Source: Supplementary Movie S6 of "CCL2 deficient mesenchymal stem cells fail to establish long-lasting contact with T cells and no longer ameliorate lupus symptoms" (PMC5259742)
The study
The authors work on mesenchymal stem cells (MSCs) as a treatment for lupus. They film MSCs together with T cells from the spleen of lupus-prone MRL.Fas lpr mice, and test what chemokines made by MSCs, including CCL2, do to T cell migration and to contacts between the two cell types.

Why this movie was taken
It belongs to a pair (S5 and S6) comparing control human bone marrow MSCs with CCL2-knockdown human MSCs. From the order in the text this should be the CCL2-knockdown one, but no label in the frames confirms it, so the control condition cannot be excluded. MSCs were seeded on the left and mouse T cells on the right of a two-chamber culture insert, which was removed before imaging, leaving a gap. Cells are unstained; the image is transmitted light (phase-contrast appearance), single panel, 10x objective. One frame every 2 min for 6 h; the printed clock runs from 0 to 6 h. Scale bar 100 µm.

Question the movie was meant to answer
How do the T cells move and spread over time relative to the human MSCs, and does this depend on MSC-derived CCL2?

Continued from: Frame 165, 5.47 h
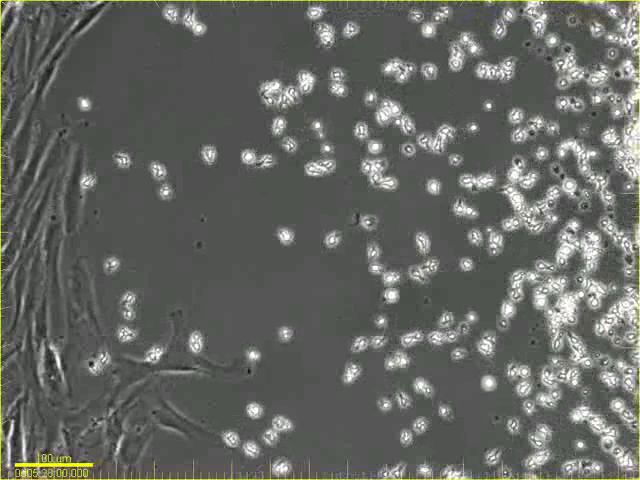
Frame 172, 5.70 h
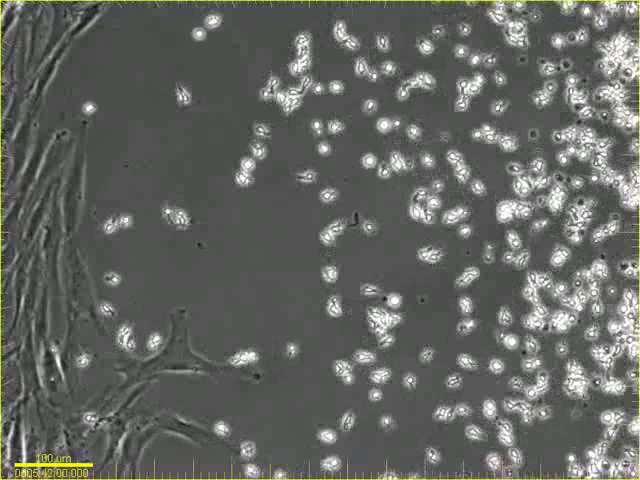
The T cells now gather around a neighbour beside the leading tip of the protruding MSC. The round T cell there has barely moved since about 5.1 h, and a second creeps roughly 55 µm along the MSC edge and abuts it by 5.70 h, consistent with contact guidance followed by T cell adhesion. The former occupant of the lateral branch stays on its concave edge, about 18 min after returning, while the branch broadens at its base into a web. Within the sheet, a T cell probably crawls some 70 µm across MSCs, above or below them.

Elsewhere T cells pair up rather than close on the sheet. Two meet near its margin around 5.63 h after moving 60–80 µm, mainly parallel to it, and a scout turns back about 70 µm to join a string of four. Round cells drift up to about 20 µm the same way, so drift contributes only part of the parallel movement.

The crowd's lower clusters loosen while a dense mass gathers at its upper far edge. The leading tip gains about 10 µm. About 35–40 T cells still occupy the MSC-facing half: local retention without net advance.

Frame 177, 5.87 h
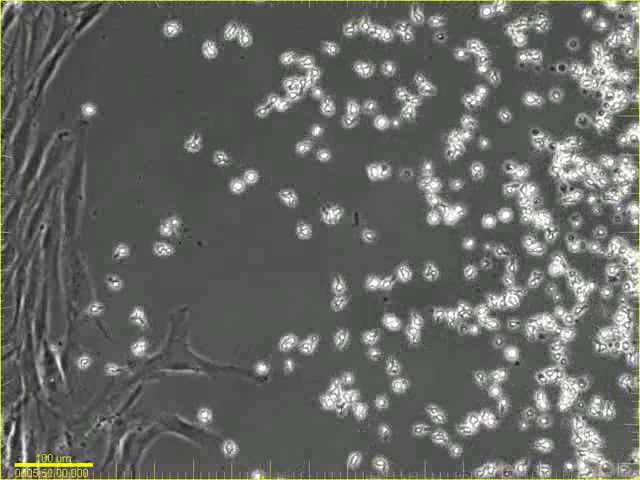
The T cells at the protruding MSC again swap places, showing that individuals can be held there without the group staying together. The pair at its leading tip shifts outward and separates by about 5.83 h: the elongated one crawls some 55 µm into the gap while a round one stays on the tip, now clearly overlapping the process. Its shape suggests it is the long-stationary cell rather than the newcomer. Beside the lateral branch, one T cell backs away about 20 µm while another runs along the MSC's edge toward the sheet, consistent with contact guidance.

T cell pairing is just as reversible. The pair near the margin splits by 5.73 h, and one member crawls about 60 µm away from the MSCs to join other T cells, while the string of four loosens. In mid-gap, one cluster breaks up as a compact one forms lower down, and part of the crowd links into a chain about 120 µm long. Round cells drift up to about 15–20 µm.

About 40 T cells now occupy the MSC-facing half, some having entered from beyond the view. Continued dispersal still explains this without strong attraction; a CCL2 effect needs the paired movie.

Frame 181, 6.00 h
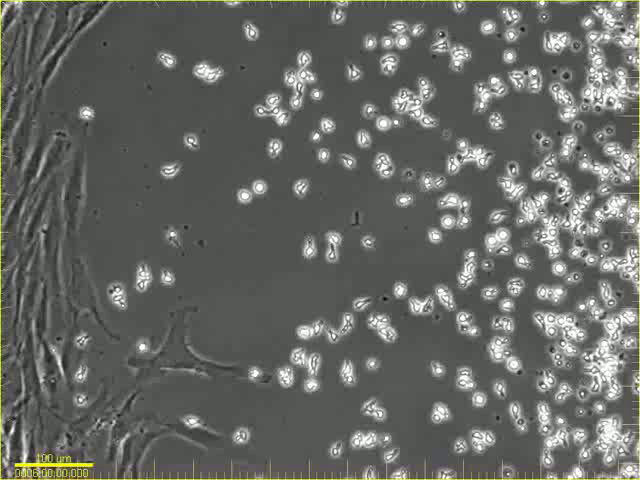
The T cells end the movie in lasting exchange with the MSCs, with no mass arrival. Three now overlap the sheet near the base of the protruding MSC, above or below it: one crawled about 40 µm from the margin, another about 55 µm across the MSCs. Adhesive crawling on MSC surfaces is plausible. The round T cell at the leading tip stays, and another holds beside the protruding MSC. From about 5.97 h a loosening mid-gap cluster sends several T cells to within roughly 30–40 µm of that tip, where they link briefly and then space out. Near the margin, others form two apparent pairs.

The protruding MSC now looks star-shaped and its link to the sheet seems to have thinned, perhaps because its rear is releasing; this remains uncertain. A second MSC below it also reaches well into the gap.

The crowd's long chain breaks up. About 40 T cells still occupy the MSC-facing half. Over six hours, persistent random crawling with reversible adhesion can explain the spread; weak attraction, or any CCL2 effect, needs the paired movie.

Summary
Two motile systems share the gap: MSCs adhere, flatten and extend slow lamellae, while T cells repeatedly polarise, crawl, turn and round up. At 0.00 h the foremost polarised T cells lie about 300 µm from the MSC sheet. Scouts cross at roughly 5 µm/min, and the first apparent contact comes near 1.40 h but is brief. From 2.47 h contacts become more frequent. T cells slide along MSC margins, overlap the sheet and leave, as reversible adhesion and contact guidance would produce; several stay 30–50 min. One overlaps MSC edge and rim from about 3.97 to 5.43 h, though from about 4.7 h it is round and drifting, so adhesion then is doubtful. Meanwhile T cells collide, cluster, separate and divide. The MSC-facing half goes from a few T cells to about 22 (3.17 h), 30 (4.33 h) and 40 (6.00 h), while the far side stays crowded and is probably replenished from outside the view. Two MSCs extend into the gap, while most of the sheet barely advances.

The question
The movie answers this partly. It shows how T cells move: individually, with frequent reversals, diluting from the crowd into the gap and touching MSCs reversibly. Tracked T cells in the gap average only about 0.2–0.5 µm/min toward the MSCs at path speeds near 4 µm/min, barely distinguishable from none, so dispersal without strong attraction fits. Slow drift along the margin adds sideways movement. This movie alone cannot answer the CCL2 question. In the paired movie S5, from a similarly empty start, the same count gives about 50 T cells in the MSC-facing gap at 3.17 h and nearly 100 at 6.00 h, against 22 and 37 here, and mean MSC-ward movement is about 0.4–0.7 µm/min. That direction suits S5 as the control and a CCL2 contribution; other work also reports that human MSCs use CCL2 to attract mouse T cells (PMC7077055). But neither movie is labelled, each is one field, and MSC layout and T cell supply differ, so replicates with tracked bias and contact time are needed.

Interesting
T cells divide and soon crawl again. Separated daughters appear by 2.23, 2.80 and 2.90 h, and others cleave at 3.20 and 5.17 h. They therefore include cycling cells, and cytokinesis only briefly interrupts migration. An MSC also rounds, cleaves by 2.43 h and re-spreads. I am confident about these divisions. A nuclear reporter with tracking could test whether MSC proximity alters division rate.

T cell aggregates repeatedly form and dissolve, including two masses about 100 µm across at 4.87 h, the upper broken up by 5.13 h. Most pairs part within minutes, but one holds for about an hour (3.97–5.03 h). The turnover is clear; its cause is not. Weak integrin adhesion, mutual attraction or crowding could explain it. LFA-1 or ICAM-1 blockade, and simulations of crawling cells without attraction, could separate these.

One MSC extends its tip roughly 170 µm and becomes star-shaped, its link to the sheet apparently thinned by 6.00 h. It may be an individual leaving the sheet, and its edges give T cells a crawling surface. The extension is certain; detachment is not. Membrane and adhesion reporters, longer imaging and MSC-only cultures could test release and any T cell influence.

